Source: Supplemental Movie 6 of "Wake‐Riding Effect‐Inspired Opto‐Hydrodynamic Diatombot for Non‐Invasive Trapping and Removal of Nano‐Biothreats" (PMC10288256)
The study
The authors use a scanning 1064 nm optical tweezers system to rotate and steer the three-armed, normally immotile diatom Phaeodactylum tricornutum. They call the driven diatom an opto-hydrodynamic diatombot (OHD) and test how it acts on small contaminants such as viruses, bacteria and mycoplasmas.

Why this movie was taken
It compares different numbers of OHDs working on Escherichia coli in a disc-shaped microfluidic channel with a side outlet. Three greyscale microscope panels are shown side by side: single OHD (left), two-OHD array (middle), three-OHD array (right). Red arrowheads mark OHDs. Yellow arrowheads mark E. coli; the authors added them by hand to each frame because the bacteria are hard to see, so they are not fluorescence. No cultured mammalian cells are mentioned for this test. Video was captured at 60 frames per second. Each panel has its own clock, starting at zero; the last field may be video frames or hundredths of a second (not stated). Scale bars 10 µm.

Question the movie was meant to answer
How do the positions of the bacteria change over time in each panel, and does this differ with the number of OHDs?

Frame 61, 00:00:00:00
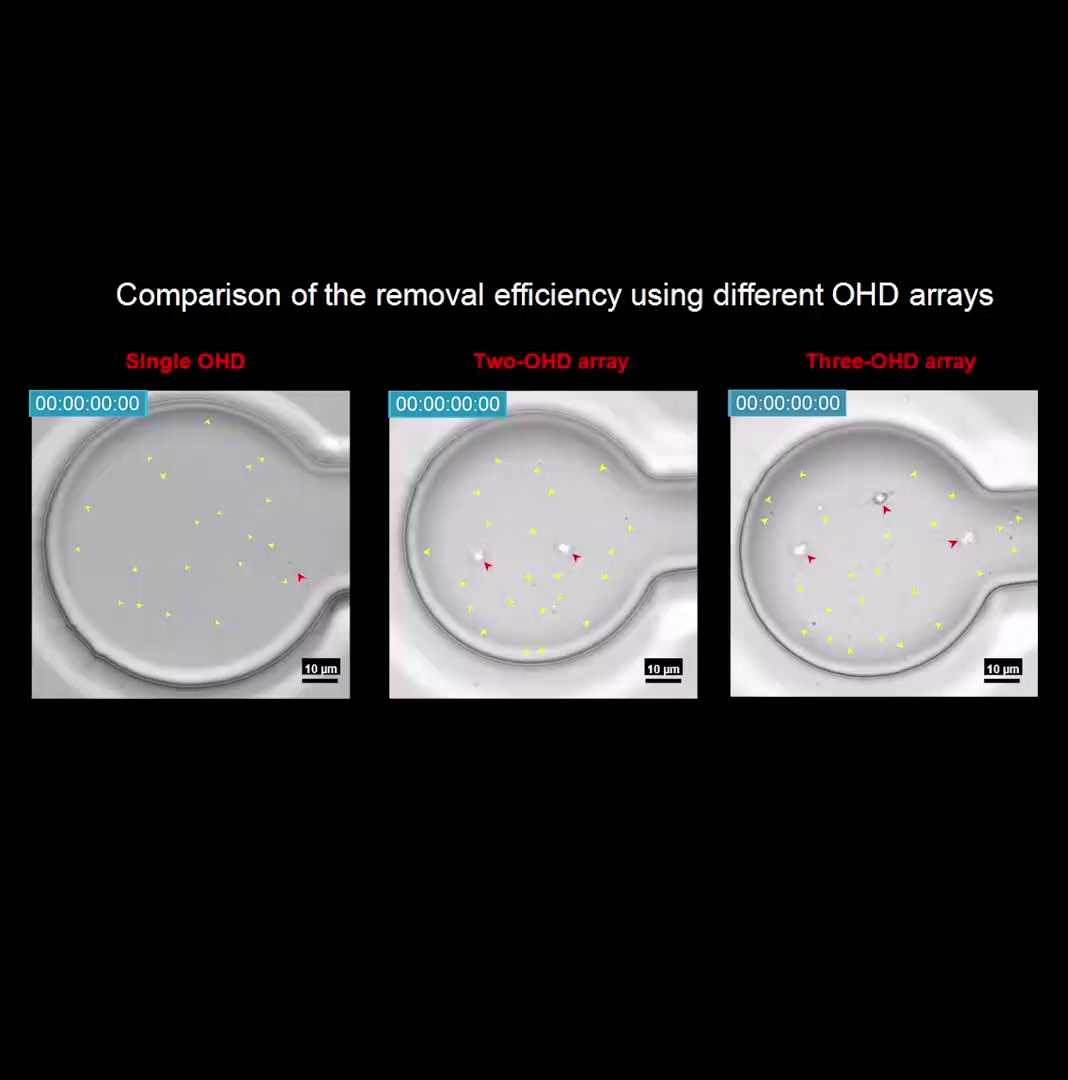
Each chamber pairs living *Phaeodactylum tricornutum* cells with *E. coli* in still-looking fluid, and the test is whether diatoms driven in rotation can bring bacteria to the side outlet. The triradiate form has three slender arms around a central body and no flagella, so it cannot swim. The scanning trap supplies the motion, at a near-infrared wavelength that water and cells absorb only weakly. In the authors' own demonstration of rotation, the trap carries a diatom round a circle about 20 µm across while its arms keep nearly the same tilt, so rotation may mean orbiting, not spinning on the spot. At this scale viscosity dominates: flow lasts only while the diatom moves, and it weakens within a few cell lengths. Bacteria a micrometre or two long should be carried along by it, competing with Brownian motion and any swimming of their own.

At time zero the bacteria are scattered through all three chambers, with no clearing around any diatom. The single diatom is marked near the outlet mouth, though its body is hardly visible; the pair sits across mid-chamber; the trio is spread from the far side to the outlet mouth, and the uppermost cell shows thin arms. The starting points are unequal: 20 bacteria are marked with one diatom, about 22 with two and 24 with three, and a few already lie in the trio's outlet. One still cannot show whether rotation has begun.

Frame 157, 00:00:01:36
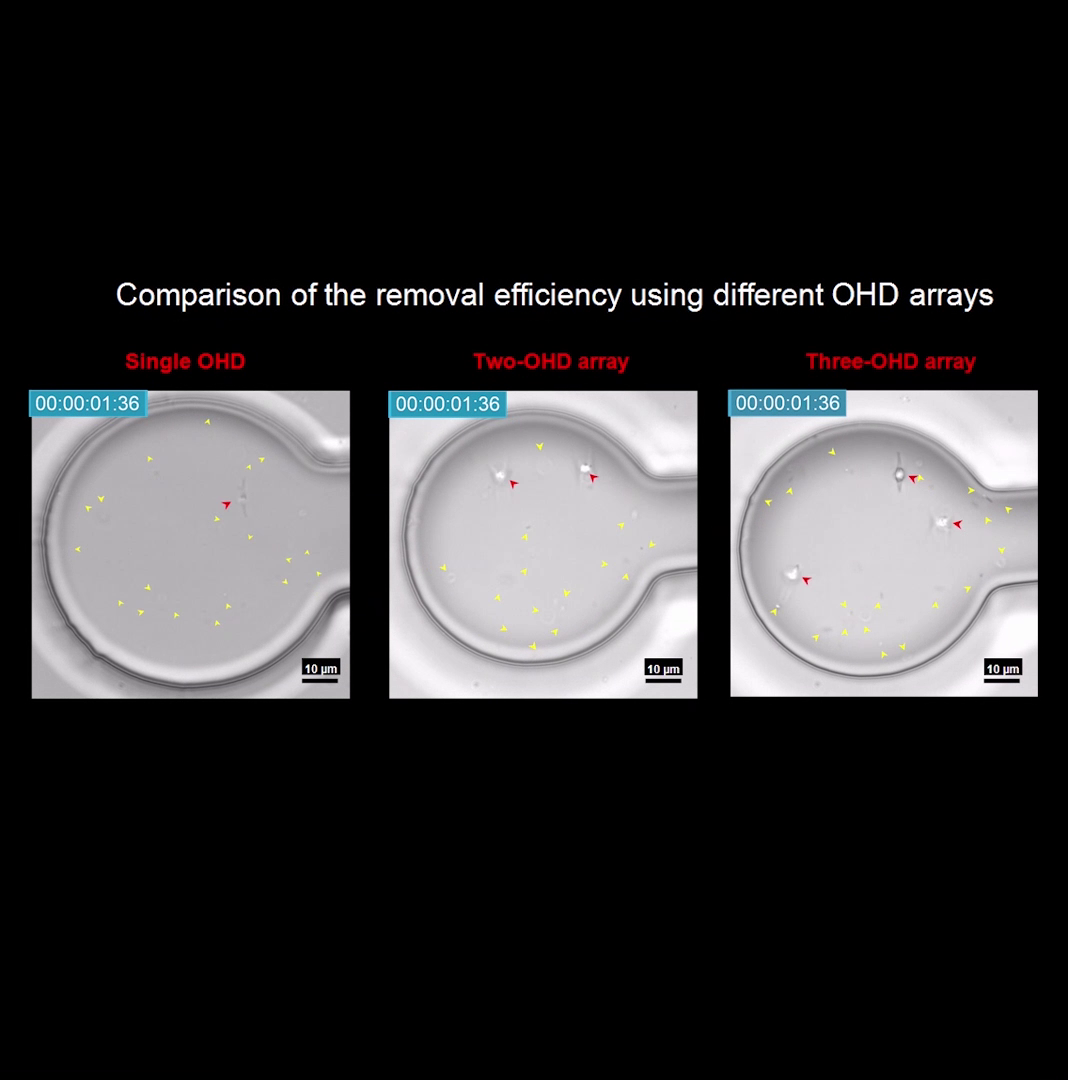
The trap sweeps every diatom round a small circle, always anticlockwise as viewed, and this orbit is the driven rotation. The circles are about 13 to 16 µm across and are completed roughly 4.5 to 5.5 times per clock second, fastest for the single diatom. If the clock is real time, the cells travel at about 150 to 250 µm/s, so each drags a short-range viscous flow around its whole circuit. The pair orbits in step about 22 µm apart. The trio's clearest cell changes tilt irregularly as it goes, but not in step with its orbit.

The bacteria respond to distance. Marked *E. coli* fall from 20 to 19 with one diatom, 22 to 14 with two and 24 to 18 with three. In the arrays, bacteria within about 18 µm of a diatom shift about twice as often as farther ones, and those outside the chamber's centre mostly shift anticlockwise, the same sense as the orbits. That is what entrainment predicts; independent swimming would give no shared sense. With one diatom, bacteria by the far and upper walls mostly stay put. Many lost marks were last seen close to a diatom, consistent with capture, though defocus is possible.

The clock's last field rolls over at 60, so it is not hundredths.

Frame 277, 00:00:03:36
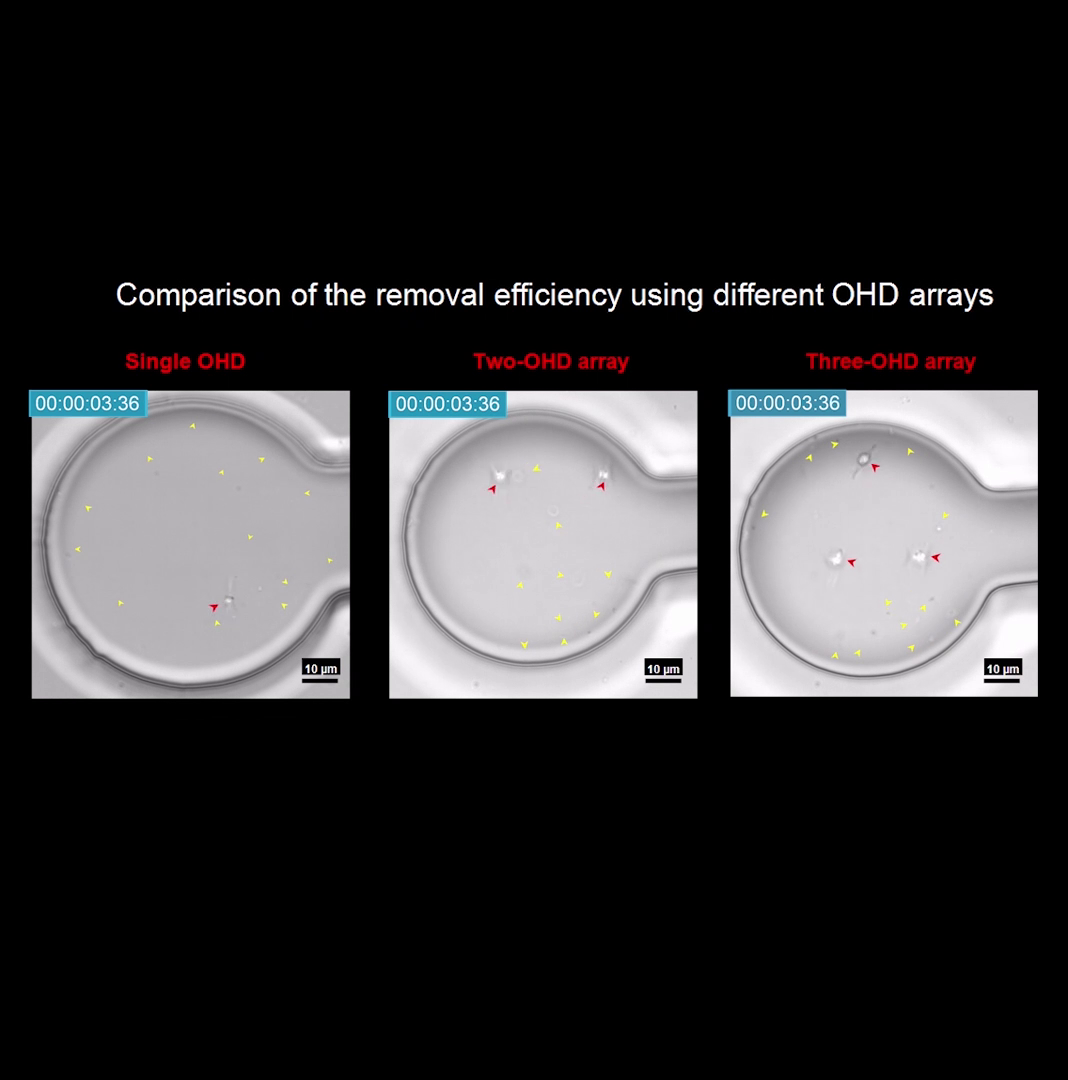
Clearance now reaches all three chambers. Marked *E. coli* fall from 19 to 13 with one diatom, 14 to 9 with two, and 18 to 12 with three, roughly a third each, so this interval alone shows no advantage of numbers. Since the start, the pair has cleared proportionally most.

The orbiting single diatom is carried to the far side and then through the lower chamber, where several marks disappear. The pair keeps circling over nearly the same two places, so the same water is swept on each circuit, with about 24 µm between the cells. In both arrays, bacteria within about 18 µm of a diatom shift two to three times as often as distant ones, supporting a short-range drive.

Bacteria near the trio's lower wall shift toward the outlet while some along the upper wall creep away from it. Both movements are anticlockwise, like the orbits, so the orbiting cells probably set up a slow circulation round the whole chamber, which carries bacteria to the outlet along one side and back along the other. Most outer bacteria in the other chambers shift the same way. The trio's outlet is now free of marks, though departures are not resolved. Its clearest diatom holds similar tilts through most of about nine circuits, so the trap mainly carries it round instead of spinning it.

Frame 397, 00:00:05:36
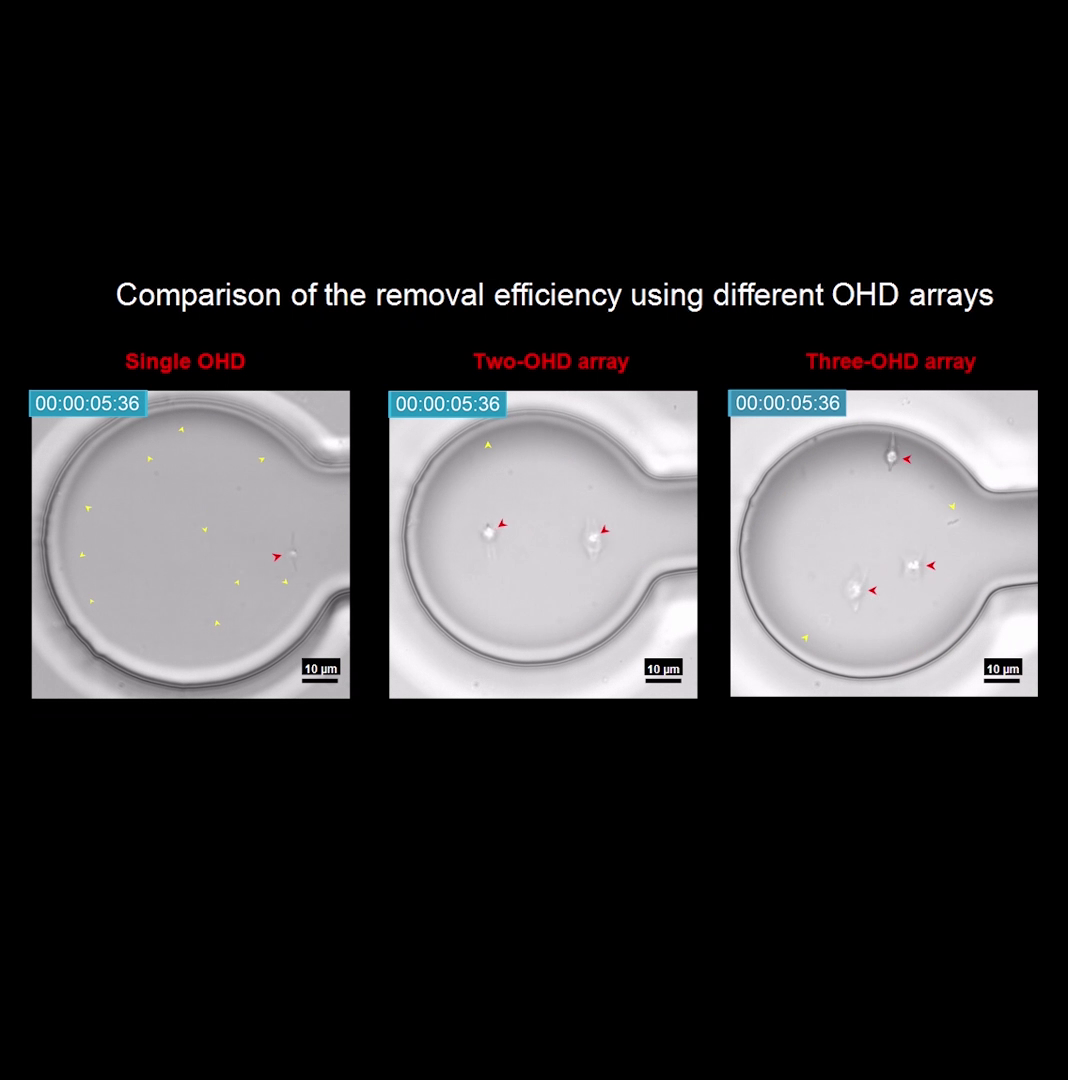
The arrays now outpace the single diatom: marked *E. coli* fall from 9 to 1 with two diatoms and 12 to 2 with three, but only 13 to 10 with one. Three show no clear gain over two. The single chamber is also wider, about 77 against 68 µm, and its rotor now circles mainly near the outlet. Bacteria within about 18 µm of it shift some ten times as often as those beyond, so the remaining ones are probably out of its reach.

The pair's steepest loss comes as its circles are moved about 15 µm into the lower chamber, bringing fresh bacteria into range. One bacterium is drawn into the outlet mouth and stays there about 0.7 s, then loses its mark just as the orbiting outlet-side diatom comes alongside. That fits capture better than export. Another waits about 1.2 s in the trio's outlet. Then a marked, clearly rod-shaped cell appears by the outlet's upper lip and drifts inward about 5 µm. It may be the same bacterium coming back, although the jump between the two positions is too abrupt to follow. Along the trio's upper wall, bacteria keep moving away from the outlet, in the sense of the orbits. A bacterium at the outlet has therefore not yet left: the circulation can return it or a diatom can collect it.

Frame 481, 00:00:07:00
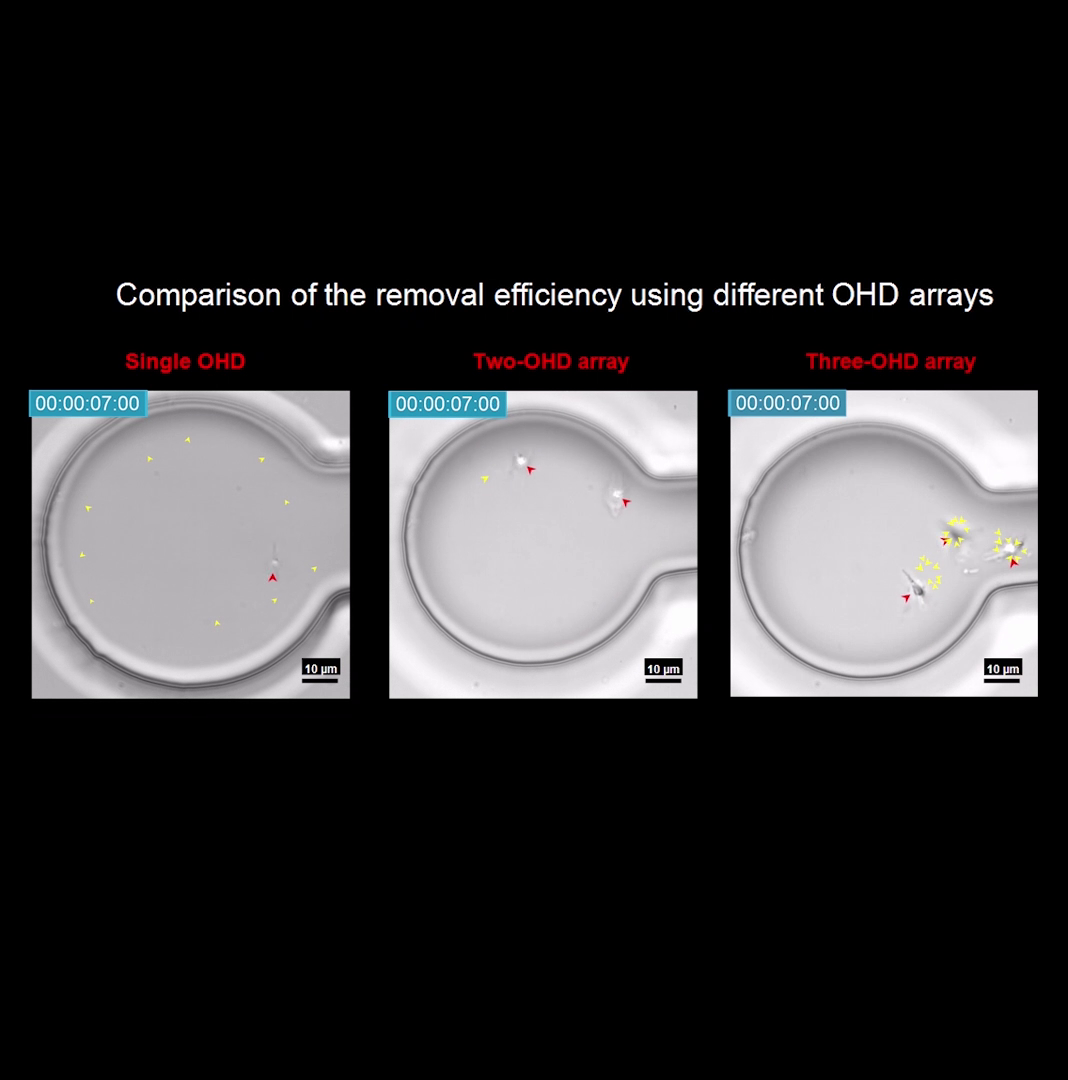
The trio now appears to have gathered its bacteria around the diatoms and brought them to the outlet. The rod-shaped bacterium near the upper lip is drawn inward between the orbiting cells, and by about 6.3 s both remaining bacteria have lost their marks. The diatoms then reappear at the outlet, no longer orbiting, and about 25 marked *E. coli* soon ring them. That roughly matches the starting 24, so most lost marks were probably captures, by the rotors' local flow and perhaps also by the trap or contact with the cell surface. The relocation happens between neighbouring frames and an object appears at the far wall at the same moment, suggesting a cut, so transport itself is unseen.

The lowest diatom then moves about 5 µm off while its marked cluster stays put, consistent with release. After another abrupt change, in which the diatoms reorient, a few rod-like bodies lie free between the clusters.

The pair, still orbiting in step, pursues one or two remaining bacteria near the upper wall. The single diatom still leaves ten: it nudges a few near the outlet on its circuits, while those by the far wall, beyond its reach or adhered, stay put.

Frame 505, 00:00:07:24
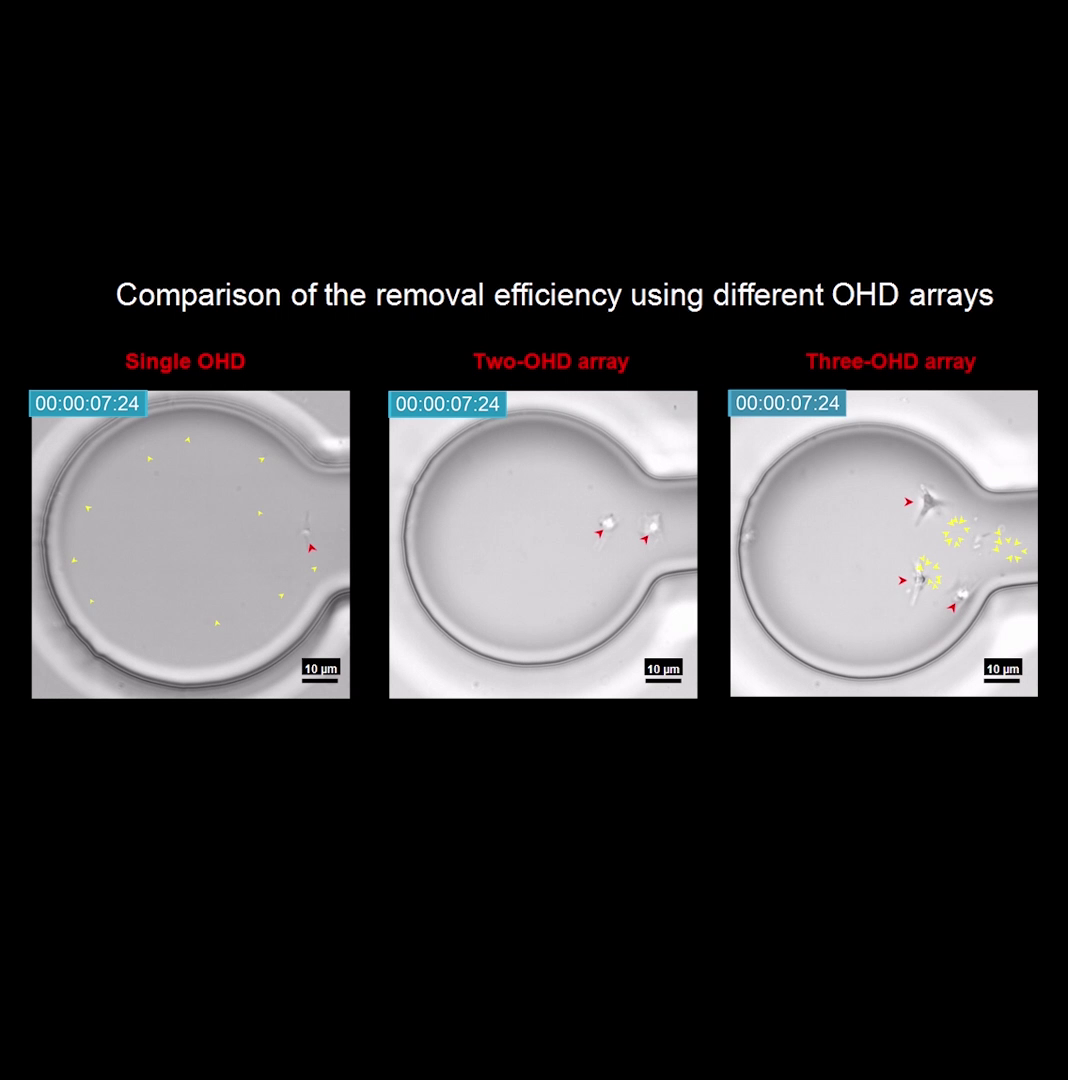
The trio now looks as if it is unloading: two diatoms withdraw from the outlet while their clusters of marked *E. coli* stay behind. The upper one leaves first and comes to rest with its three arms in view; the one in the outlet then retreats to the lower lip. Between the two vacated clusters, several rod-like bodies about the size of bacteria become visible and change position, probably freed *E. coli*. None of the three diatoms is orbiting any longer, and at this scale viscosity ends a rotor's flow almost at once, so nothing would hold the bacteria in place. The lower diatom swings back against its own group, so separation there is incomplete. The marks keep a rigid ring layout while the rods move, so they do not track the bacteria individually.

The pair loses its last marked bacterium and heads for the outlet mouth, probably carrying captured cells, though none are marked.

The single diatom makes about two circuits and still leaves ten. On the upper leg of its orbit it travels inward, and one bacterium there shifts inward with it, away from the outlet. A far-wall bacterium also steps outward, well away from the rotor; diffusion, swimming or slow circulation could explain it.

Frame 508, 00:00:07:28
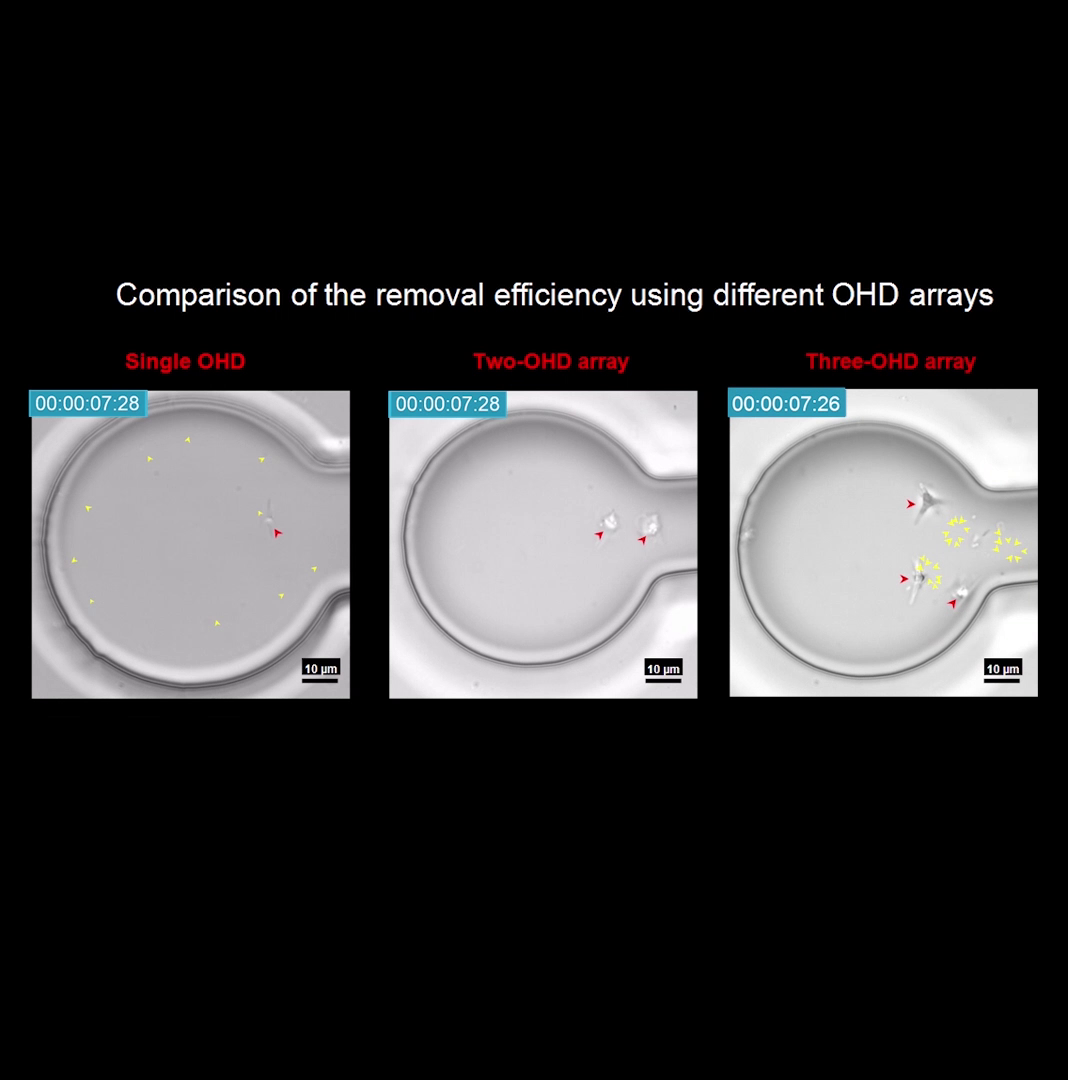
The single diatom is on the upper leg of its anticlockwise orbit: it moves about 10 µm, from the outlet side of its circle across the top and inward, passing close to the innermost marked bacterium. It does not stop there; this is a small part of a circuit it completes more than five times per clock second. At about 250 µm/s, if the clock is real time, viscous drag on a cell this size is only some ten to twenty piconewtons, plausible for a trap. The bacterium does not move as the diatom draws alongside, nor do the other nine, so this part of one pass has no visible effect. Any transport must build up over repeated circuits.

The pair now holds still at the outlet mouth with no bacteria marked. Both bodies look lumpier, with small bright specks over them, which would fit bacteria packed against the cells, although a change of focus could also do this. It shows no unloading.

The trio's clock stops at 07:26, so its stillness is the end of that recording, not halted biology. It ends with two diatoms clear of the marked groups, but the lower one still touching its own, leaving release there unproven.

